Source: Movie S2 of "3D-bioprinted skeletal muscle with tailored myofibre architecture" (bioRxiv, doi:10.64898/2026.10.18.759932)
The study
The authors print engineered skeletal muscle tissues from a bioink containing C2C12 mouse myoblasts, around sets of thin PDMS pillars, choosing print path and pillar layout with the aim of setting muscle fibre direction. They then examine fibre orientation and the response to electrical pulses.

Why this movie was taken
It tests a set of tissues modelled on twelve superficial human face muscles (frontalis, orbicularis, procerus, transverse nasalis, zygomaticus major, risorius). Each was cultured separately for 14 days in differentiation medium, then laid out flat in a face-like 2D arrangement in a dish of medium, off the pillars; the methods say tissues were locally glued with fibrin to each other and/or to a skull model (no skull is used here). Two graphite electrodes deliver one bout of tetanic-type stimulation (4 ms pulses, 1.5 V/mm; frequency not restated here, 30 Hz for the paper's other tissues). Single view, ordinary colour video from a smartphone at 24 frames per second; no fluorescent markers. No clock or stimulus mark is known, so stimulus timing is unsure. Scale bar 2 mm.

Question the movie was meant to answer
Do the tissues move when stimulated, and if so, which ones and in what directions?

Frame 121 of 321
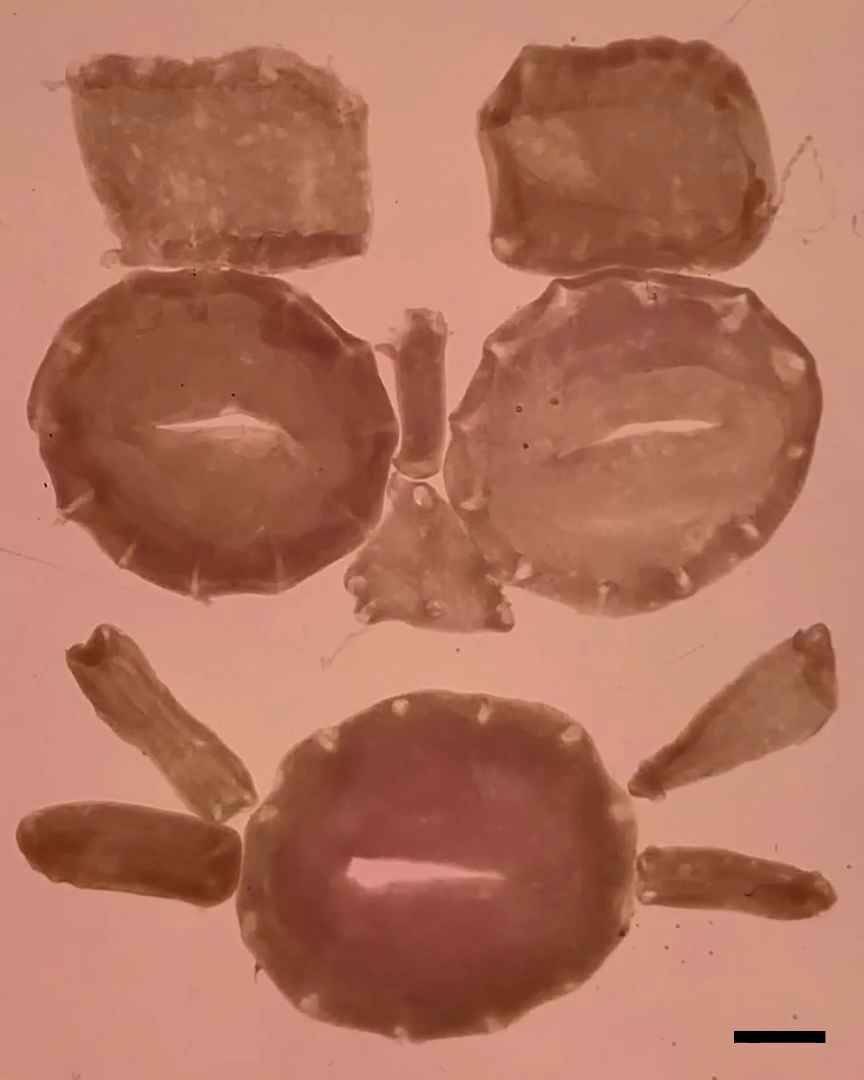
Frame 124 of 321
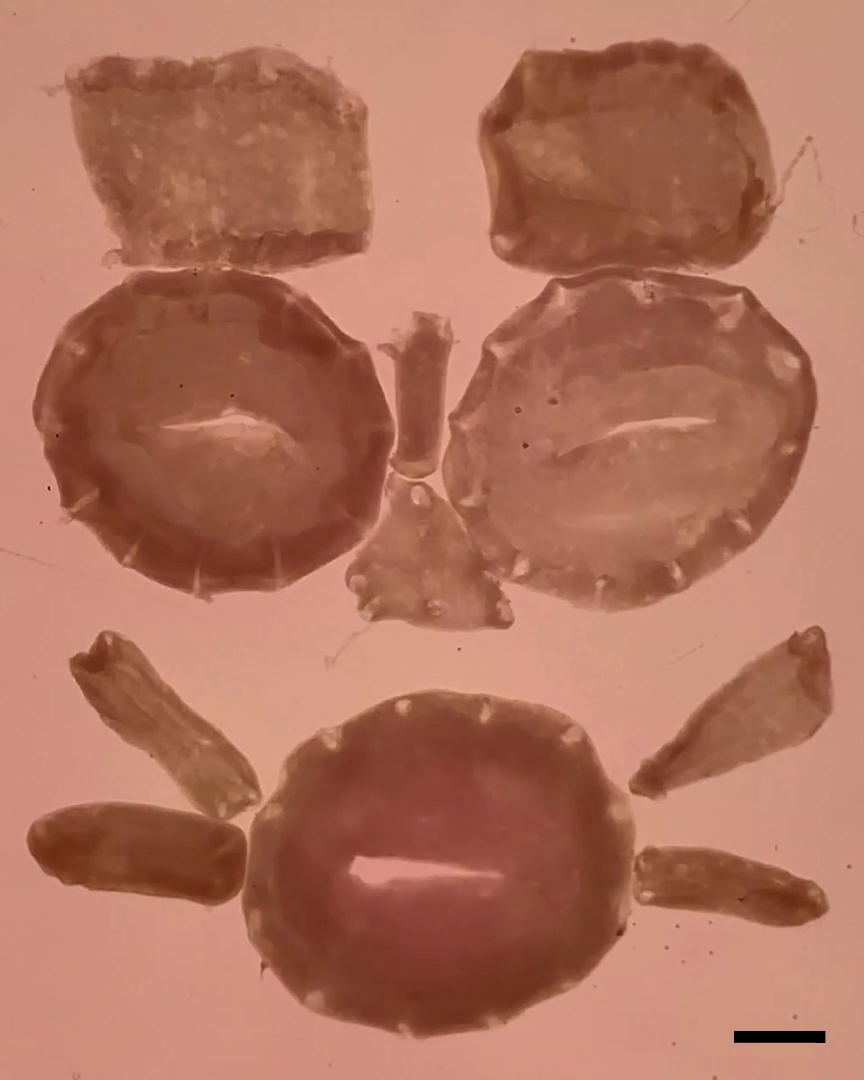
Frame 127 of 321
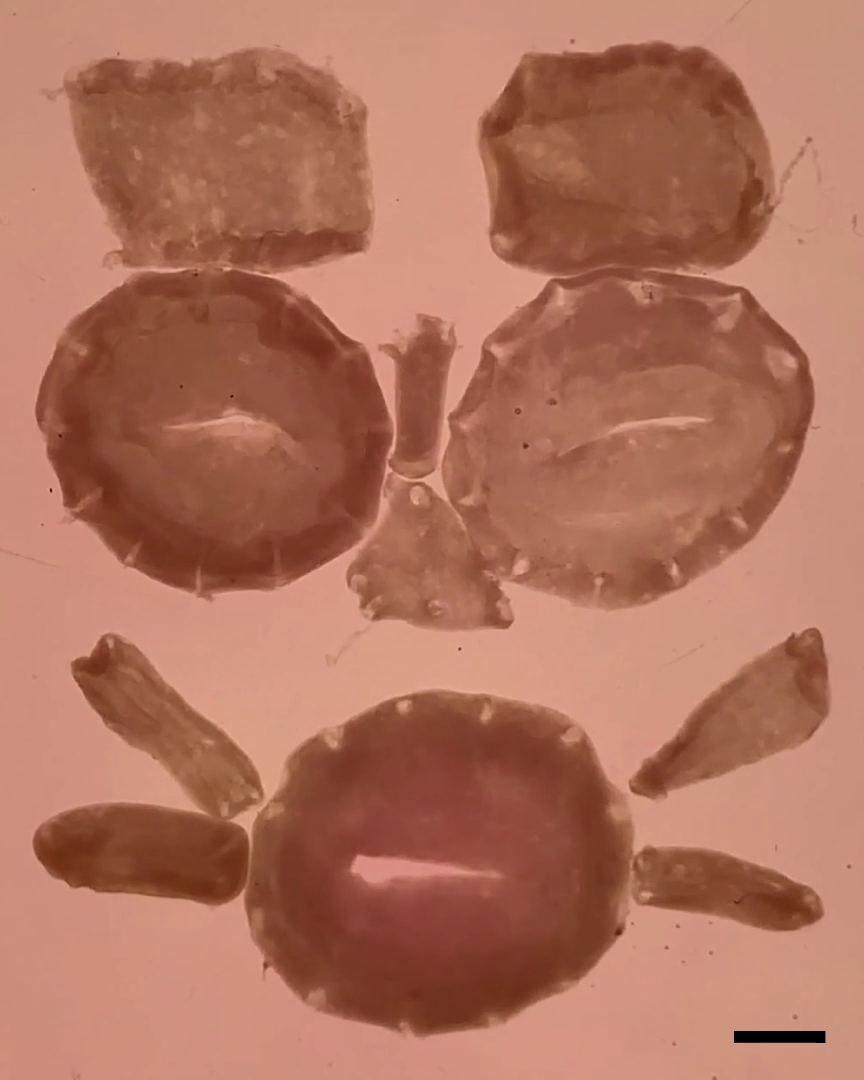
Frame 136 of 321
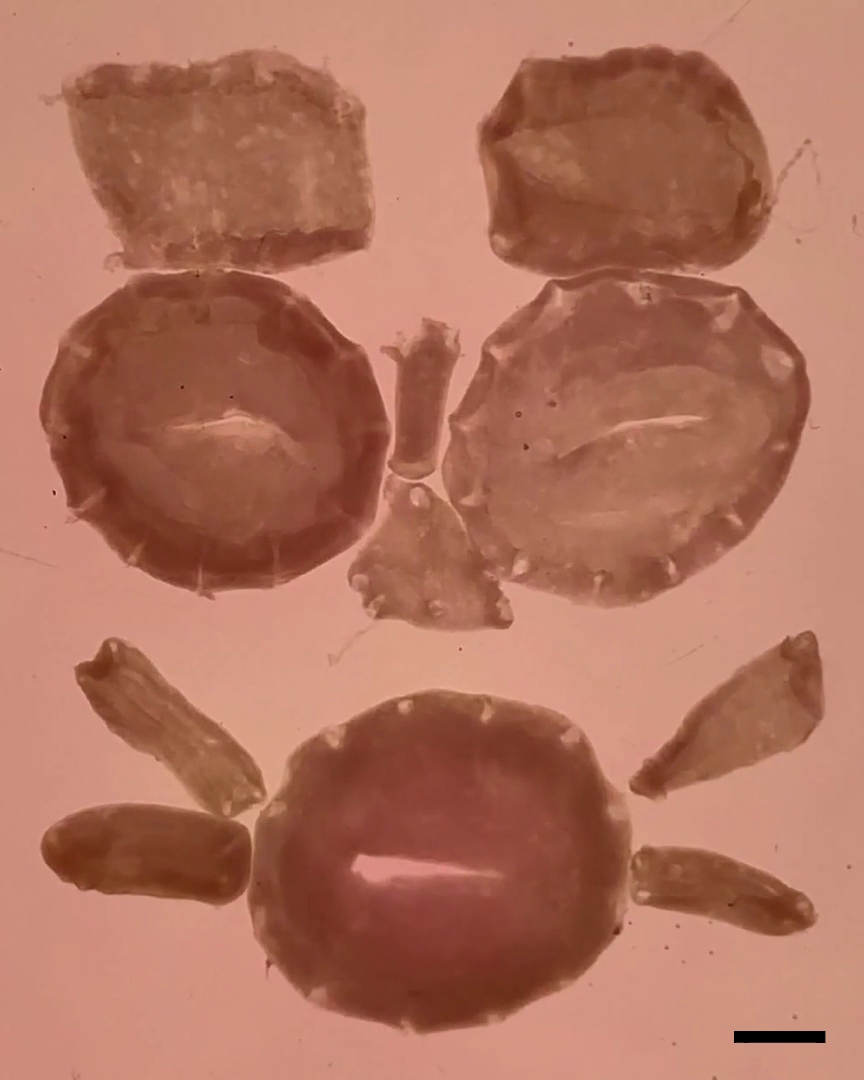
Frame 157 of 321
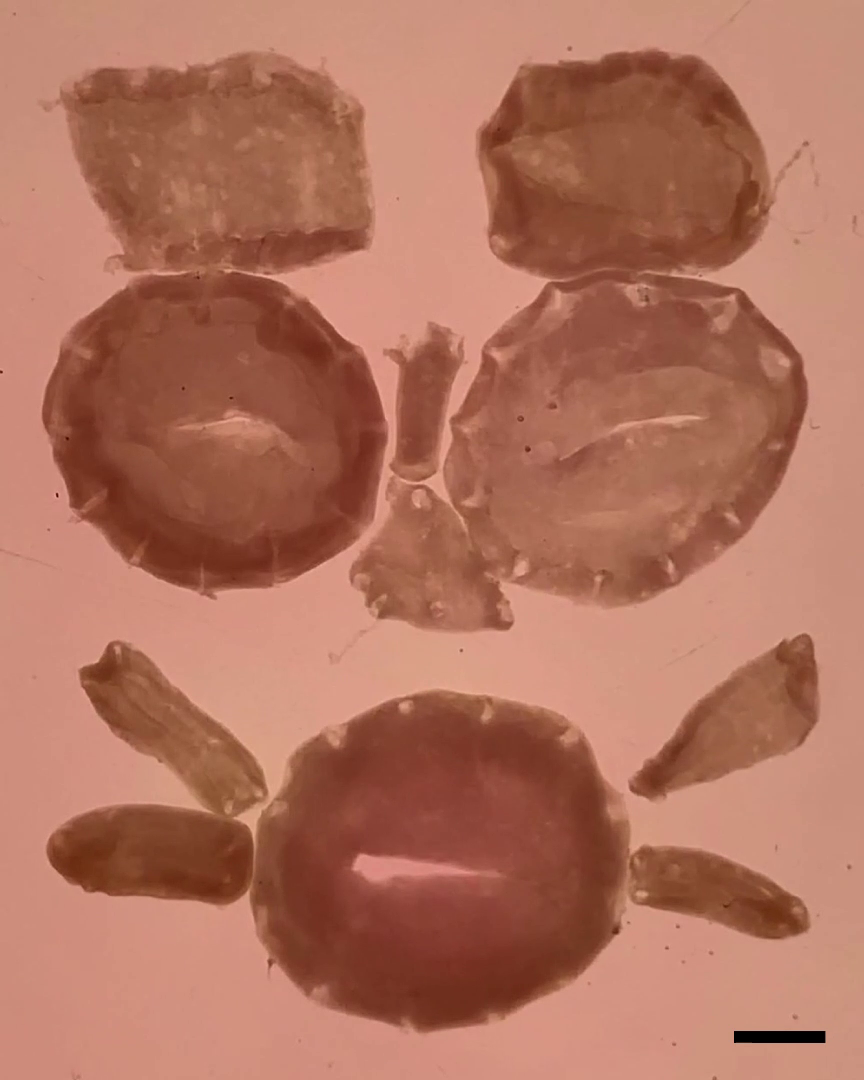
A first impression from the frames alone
One risorius bends and swings chinward while it shortens; its mirror counterpart stays nearly straight. Seen: this strap shortens by about 8 to 12%, like its counterpart, but also turns chinward by about 9 degrees and bows, against about 3 degrees for the other. It straightens partly on release and is still slightly bent in the last live image. A uniform strap with symmetric fibres should shorten along its axis, so bending implies a left-right difference in active force, stiffness or grip across its width. Inference: one edge may hold more or better-aligned myotubes, or the inner end may be stuck at one corner and act as a hinge. An accidental bending actuator of this kind would matter in a study that aims to set fibre direction by printing.

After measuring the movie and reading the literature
One printed muscle strap curls as it shortens
When a set of printed face-shaped muscles is stimulated, one narrow cheek strap whose outline was already bent bends further towards the chin while shortening and straightens more slowly than it lengthens; the wider strap on the other cheek bends the same way about half as much, and the cause was not tested.

The cause of this bend could not be tested: there is no staining of these straps, no freed or turned-over strap and no second view. The one available test, strain along each edge, agrees in sign but is too weak and within tracking error.

The movie shows printed mouse-muscle tissues laid out as a face and stimulated once. The first reader noted that the risorius on the scale-bar side swings and bows chinward while shortening, whereas its counterpart stays nearly straight.

The movement is real. Tracking gives 7% shortening, 10 degrees of chinward rotation and 8-13 degrees of internal bend, against near zero in a no-motion frame. An outline measurement agrees, and the background is steady. Two corrections are needed. The resting outline is already bent by about 10 degrees, and contraction doubles this. The counterpart also turns and bends chinward, by 4-5 degrees. In all, 3 of 3 straps fitted gain chinward bend; only this one exceeds 8 degrees. It is also the narrowest of the three, so the same imbalance would bend it more.

A hinge at the inner corner is unlikely: marks on the inner face move inward with the mouth ring and turn only about 1 degree. The bend grows inside the strap. Uniform shortening cannot increase an existing curve, so unequal force, stiffness or drag is required (inference). The chin edge shortens more, 8.1 against 6.1%, but curvature would need a larger difference, and shear is far above that of a synthetic pure bend. In the counterpart the edges shorten equally despite its bend, and optical density does not single this strap out. A tip that turns from pointed to blunt suggests some roll out of plane, which one view cannot measure.

On release, at about 2.5% shortening, the bend is 5 degrees on loading and 9 on release; in the last live image 54% of the bend but 29% of the shortening remains. This lag occurs in 1 of 3 straps. Dish friction could produce it. Later frames follow a jump and were not used.

Freed straight-fibred tissues in Movie S1 bend by 2-3 degrees (2 of 2); skull-mounted risoria in S3 hardly move. The paper does not report the bend, and its displacement map does not match this layout. Bending from unequal contraction is known in designed bilayers. This is best treated as an ordinary, accidental example in one strap.

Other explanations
1. Out-of-plane curl or roll seen in projection (about 25% as main cause; likely contributes). For: the tip changes from pointed to blunt and a bright spot and slit come into view (a check image); apparent width rises 8-10% against 4% in the other risorius. Against: nothing excludes it, but the zygomaticus also widens about 8% by the fit, so widening alone is not evidence of roll. Needed test: second view; not available.

2. Friction or adhesion to the dish (about 15% as main cause, likelier for the lag). For: bend outlasts shortening in 1 of 3 straps; the right mouth rim also stays displaced at 294 (-6 px). Against: no direct evidence; untested.

3. Inner corner stuck as a hinge, or swung by the mouth ring (about 7%). For: inner end dragged 8-9 px with the rim; local fibrin glue. Against: about 1 deg of turn at the inner face.

4. Camera motion, compression or splicing (<2%): steady background, outline and flow agree. Frames 297 onward are doubtful and not used.

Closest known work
Nearest opened: PMC13658790 (passages). Muscle/scaffold bilayer actuators bend when the muscle layer contracts, and curve or even curl into a helix in culture on softer scaffold. Same: bending from unequal contraction across a section. Different: a deliberate passive layer; here a nominally uniform muscle strap. What is left as new is only an accidental instance with a lagging bend, in 1 strap.
PMC13704023 (opened, passages): review listing a walking bio-bot whose direction is set by pillar asymmetry, and a swimmer needing asymmetric stiffness. Same principle, different device.
PMC13138982 (opened): no match for bend, asymmetr, curl, free-standing or twist.
PMC12266124, PMC11468554, PMC12076278 (not opened, abstract openings only): bioprinted muscle or thin-film actuators.
Six searches were run; none gave this exact case, which is weak evidence of absence.

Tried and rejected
Hinge at an inner corner: about 1 deg of turn. Camera drift: background steady. Thicker chin half: optical density does not separate this strap. Clean in-plane bending: too much shear against the synthetic bend. Apparent recovery in frames 297-321: follows a jump and matches the opening still. Fig. 5D as confirmation: outlines do not match. S3 as replicate: risoria hardly move. Lag as a general property: absent in 2 of 3 straps. Uniqueness of the bend: rejected, 3 of 3 straps gain some.

